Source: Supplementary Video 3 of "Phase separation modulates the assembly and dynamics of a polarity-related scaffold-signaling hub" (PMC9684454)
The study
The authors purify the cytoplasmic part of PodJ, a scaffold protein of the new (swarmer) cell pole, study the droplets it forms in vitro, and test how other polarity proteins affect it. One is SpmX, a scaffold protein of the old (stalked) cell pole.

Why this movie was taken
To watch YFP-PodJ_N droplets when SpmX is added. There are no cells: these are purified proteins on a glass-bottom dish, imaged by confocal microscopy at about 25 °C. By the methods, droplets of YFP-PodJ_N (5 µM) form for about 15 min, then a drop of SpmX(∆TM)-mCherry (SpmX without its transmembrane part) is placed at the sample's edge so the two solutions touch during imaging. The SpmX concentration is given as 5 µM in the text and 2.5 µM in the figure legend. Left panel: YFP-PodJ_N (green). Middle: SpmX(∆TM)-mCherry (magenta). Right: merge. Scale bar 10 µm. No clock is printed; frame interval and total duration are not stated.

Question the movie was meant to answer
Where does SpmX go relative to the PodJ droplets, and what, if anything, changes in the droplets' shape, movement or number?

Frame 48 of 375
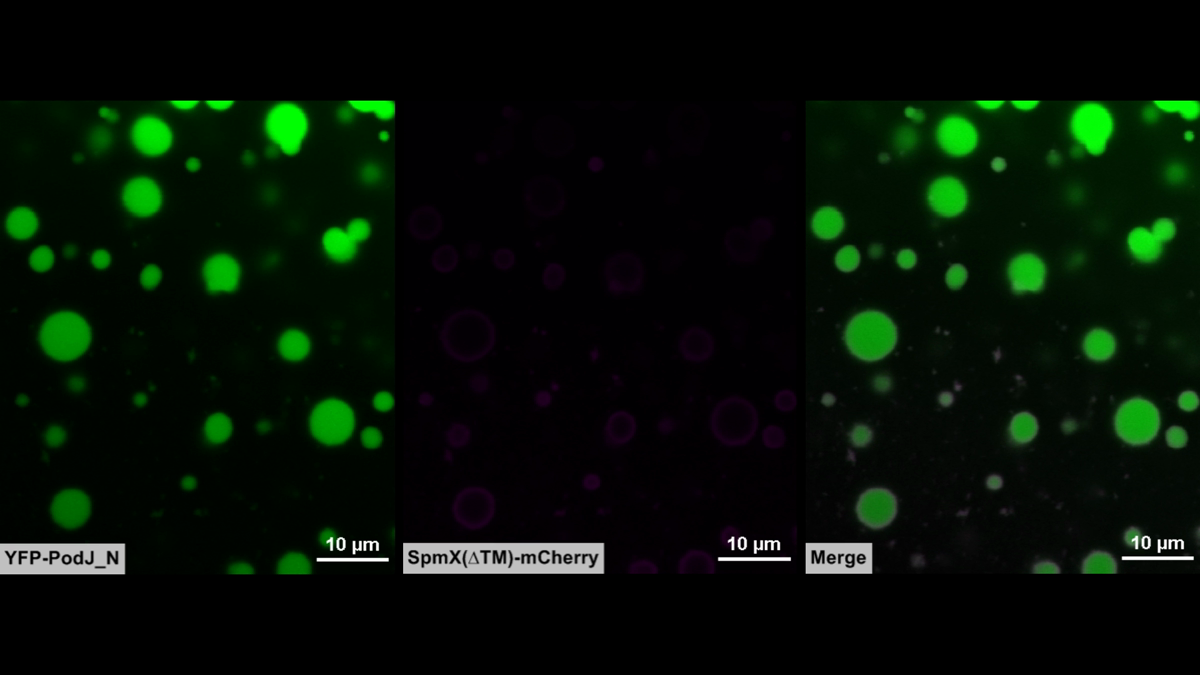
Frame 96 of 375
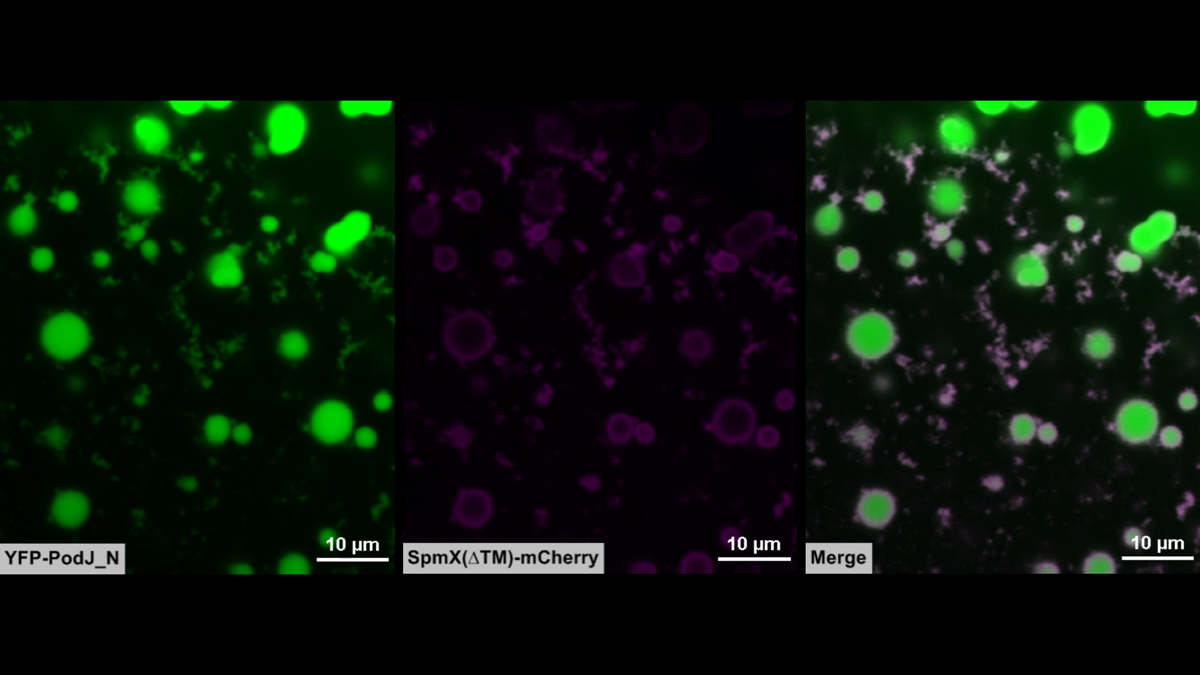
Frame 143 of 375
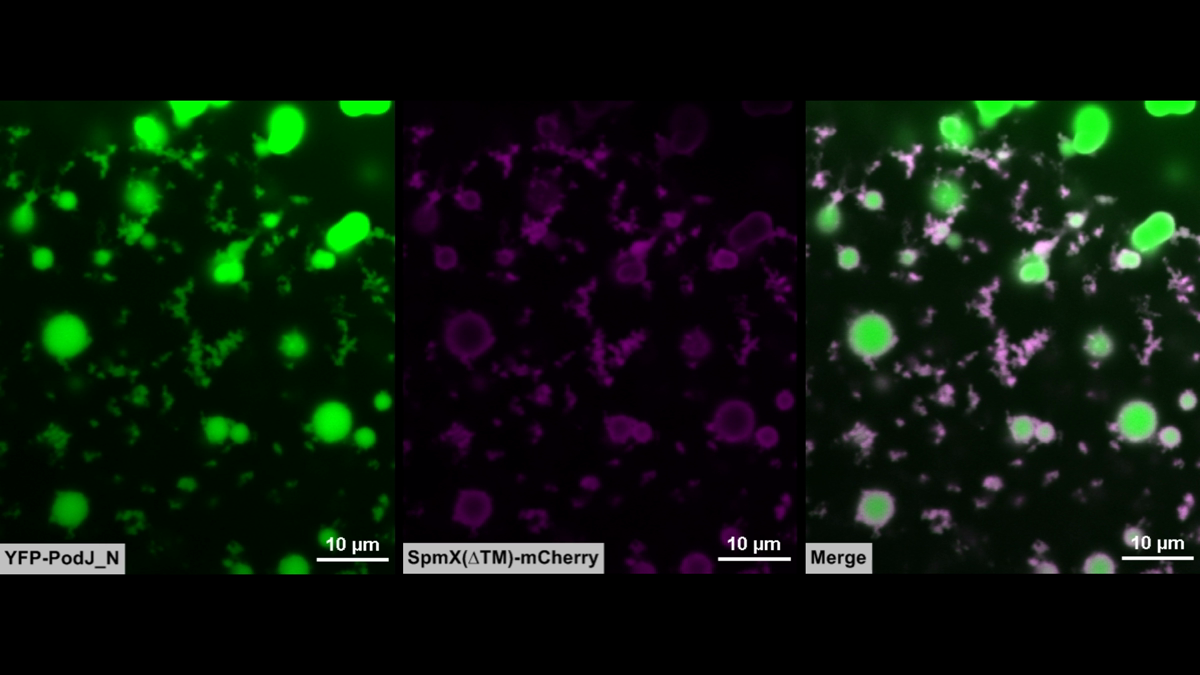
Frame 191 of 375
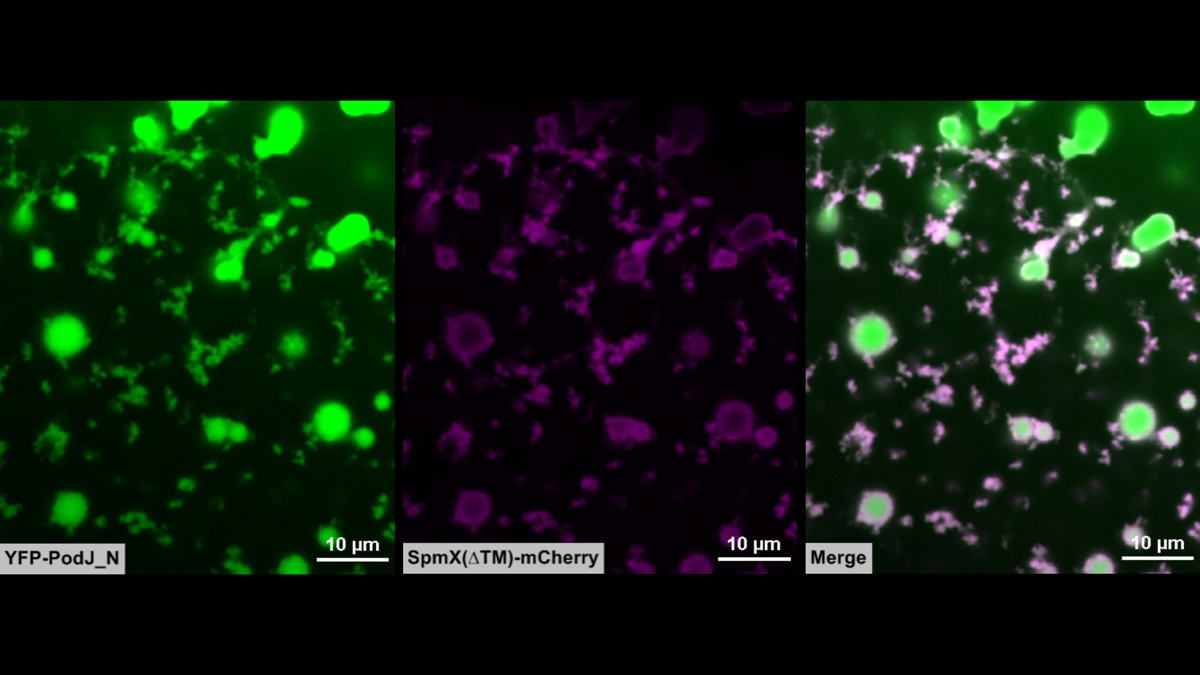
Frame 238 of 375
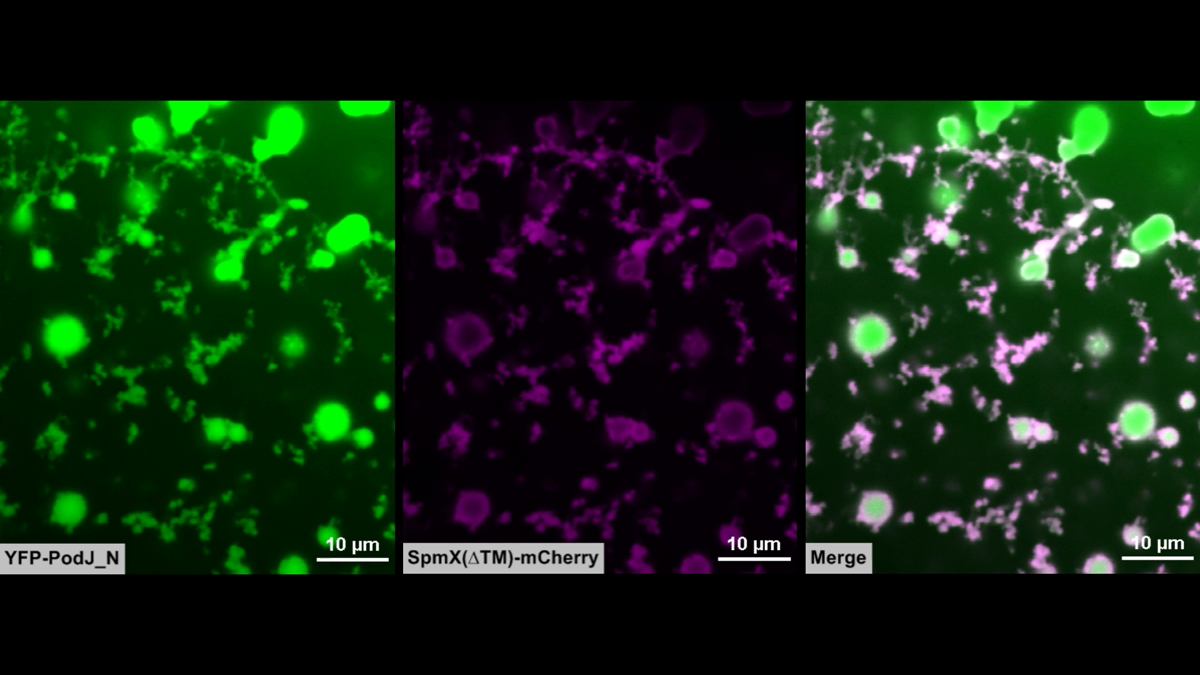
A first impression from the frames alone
The SpmX front crosses the field quickly, then nearly stops where a co-assembly seam forms, as if the reaction builds its own barrier. Seen: faint SpmX rims cross most of the field within about 36 frames. For roughly the next 200 frames clusters then stop at one arc. The arc fills from specks into a continuous strand, while the area beyond stays almost cluster-free and has a higher PodJ_N haze. Droplets beyond it keep fainter SpmX rims. A jagged SpmX boundary in roughly the same region is still there at the end. Established: two counter-diffusing reactants that precipitate can form a thin, nearly stationary membrane that slows further mixing. Inference: SpmX and PodJ_N may make such a partly sealing membrane, so that local stoichiometry is fixed by geometry instead of bulk mixing. The notes describe the seam as a place of capture, but not as a barrier that halts SpmX. The haze step is modest and the final boundary lies in another plane, so sealing is not shown.

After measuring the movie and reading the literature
Protein clump line does not stop SpmX
In one movie, mixed PodJ-SpmX clumps stop for a while along one arc and SpmX slows sharply in that region, but SpmX keeps moving past the arc and slows by a similar amount beside it, so no wall was shown, although a weak drag cannot be excluded.

The decisive tests, an inert tracer or bleaching beside the arc, cannot be run on this file, and no other movie contains SpmX. Everything below rests on one arc in one movie.

The first reader saw a line of mixed SpmX-PodJ clumps that stays put while it thickens, and suggested that it walls SpmX off. The line is real and SpmX does slow; the wall is not supported.

What is seen. SpmX coats droplets from bottom to top, at frames 13-21 low in the field and 36-96 higher up. Clumps then appear between droplets, and in two cleanly measurable sectors their upper edge stays at y 46-49 (frames 83-233) and 52-54 (128-248). Specks along it grow into a strand about fourteen times brighter from frame 98 to 263.

What a wall predicts. SpmX should be held there. At 4 of 4 places where the pixels beyond are free of droplets (6 sampled, 2 masked), it passes: 20 pixels beyond by frames 108-111, 30 pixels by 121-153, well before the strand is strong. With droplets masked, the SpmX-free share beyond the arc falls from 0.76 to 0.05 between frames 98 and 198, against 0.95 to 0.67 in a side zone. PodJ haze should build a step; its ratio is 1.18 before SpmX arrives and about 1.08 later. Droplets ahead should fall behind; the one pair compared holds near 0.3.

What went against me. Past the arc the front moves at 0.25-0.32 pixels per frame, beside it at 0.29-0.47, and one of the four points hesitates. A weak drag is therefore possible. The side zone is also an imperfect control. Finally, faint SpmX beyond the arc reaches the inside level by about frame 198, yet clumps at right appear only after about 244, which a simple concentration threshold does not predict, though the haze has only a few grey levels.

Explanation, inferred. The arc marks early nucleation in a mixing gradient, kept in place because fixed clumps go on capturing both proteins; binding to PodJ slows SpmX across the whole upper field. The paper's dose series, with round droplets at 0.1 µM SpmX and clumps from about 0.5-1 µM, fits a dose component. The final jagged boundary probably lies in another plane, as late specks and the paper's controls suggest, and late clumps may partly share that cause.

Known work. The paper argues for a coat around each droplet, not a barrier across the field, and Fig. 5 and Supp. Figs. 10-12 show no arc. True co-assembled membranes between two solutions are known elsewhere. Interest is low.

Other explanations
1. Partly sealing membrane (first reader). For: continuous strand, fixed edge, front speed past the arc at the low end of side columns (0.25-0.32 against 0.29-0.47 px/frame), one point hesitating. Against: passage at 4 of 4 readable points; zone beyond the arc fills earlier than the side zone; no growing PodJ step; rim ratio does not collapse. True sealing about 3%; weak drag about 10%. The side zone is not a perfect control: it lies farther from the arc and has the elongated droplet pair and clusters below it. The arc is a line in one optical plane, so SpmX may also pass above or below.
2. Depletion: PodJ droplets and clusters bind SpmX and slow it everywhere. For: slowing beside the arc as well; a square-root-of-time fit of 22 bands leaves a 23-frame residual, linear 30, so slowing exceeds simple diffusion. About 60% that it contributes; part of the explanation above.
3. Old mixing boundary or residual flow. For: drops touch at an edge; PodJ gradient at frame 3. Against: no sharp line before SpmX. About 15% as contributor.
4. Focus change at the end. For: droplets blur top first, dark specks appear late; PodJ-only and BSA controls also end uniform with specks. Against/undecided: my speck test shows a signal only at frame 358. About 70% for frames after 300; it may also contribute to the late clusters after 244, which weakens point (g). It does not explain the arc at 80-240.

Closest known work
PMC9684454 (source, opened by passages): nearest. Same experiment; already reports the droplet coat, amorphous clusters and dose dependence. Left as new: only that in this one field the clusters line up along one arc while SpmX passes it.
PMC5811436 (opened by passages): soft membranes self-assembled where peptide-amphiphile and protein solutions meet, with thickness and dextran diffusion across measured. Same: two co-assembling solutions in contact. Differs: a true membrane with tracer; here no tracer and passage is seen.
PMC10565817 (opened by passages): peptide-protein tubular membranes by diffusion-reaction. Different materials.
PMC9824353 (opened by passages): periodic Liesegang-type coacervate membranes. Differs: one arc, no bands.
PMC12423651 (not opened; abstract): diffusion-controlled chemical garden wall, inorganic.
PMC12373509 (not opened; abstract): sharp fronts inside DNA condensates.
No PodJ-SpmX seam found in the searches made.

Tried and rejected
Duplicate frames collapsed to 151 images. First empty-fraction comparison was inflated by a droplet halo; redone with droplets masked, same direction. Cluster tracking confounded in sectors with large droplets (x 195-260, 325-390) and not used there. Topmost-haze reading in the two seam strips captured a droplet rim and is not relied on. Rim tracker lost targets at y 134 x 60 and y 201 x 320. Square-root and linear fits both poor; no diffusion constant claimed. Speck test for focus drift inconclusive. Haze-level test of a simple cluster threshold came out against a pure threshold. My earlier claim that SpmX passes the arc 'at least as fast' as beside it is withdrawn: it arrives earlier, but local speed is similar or slightly lower.

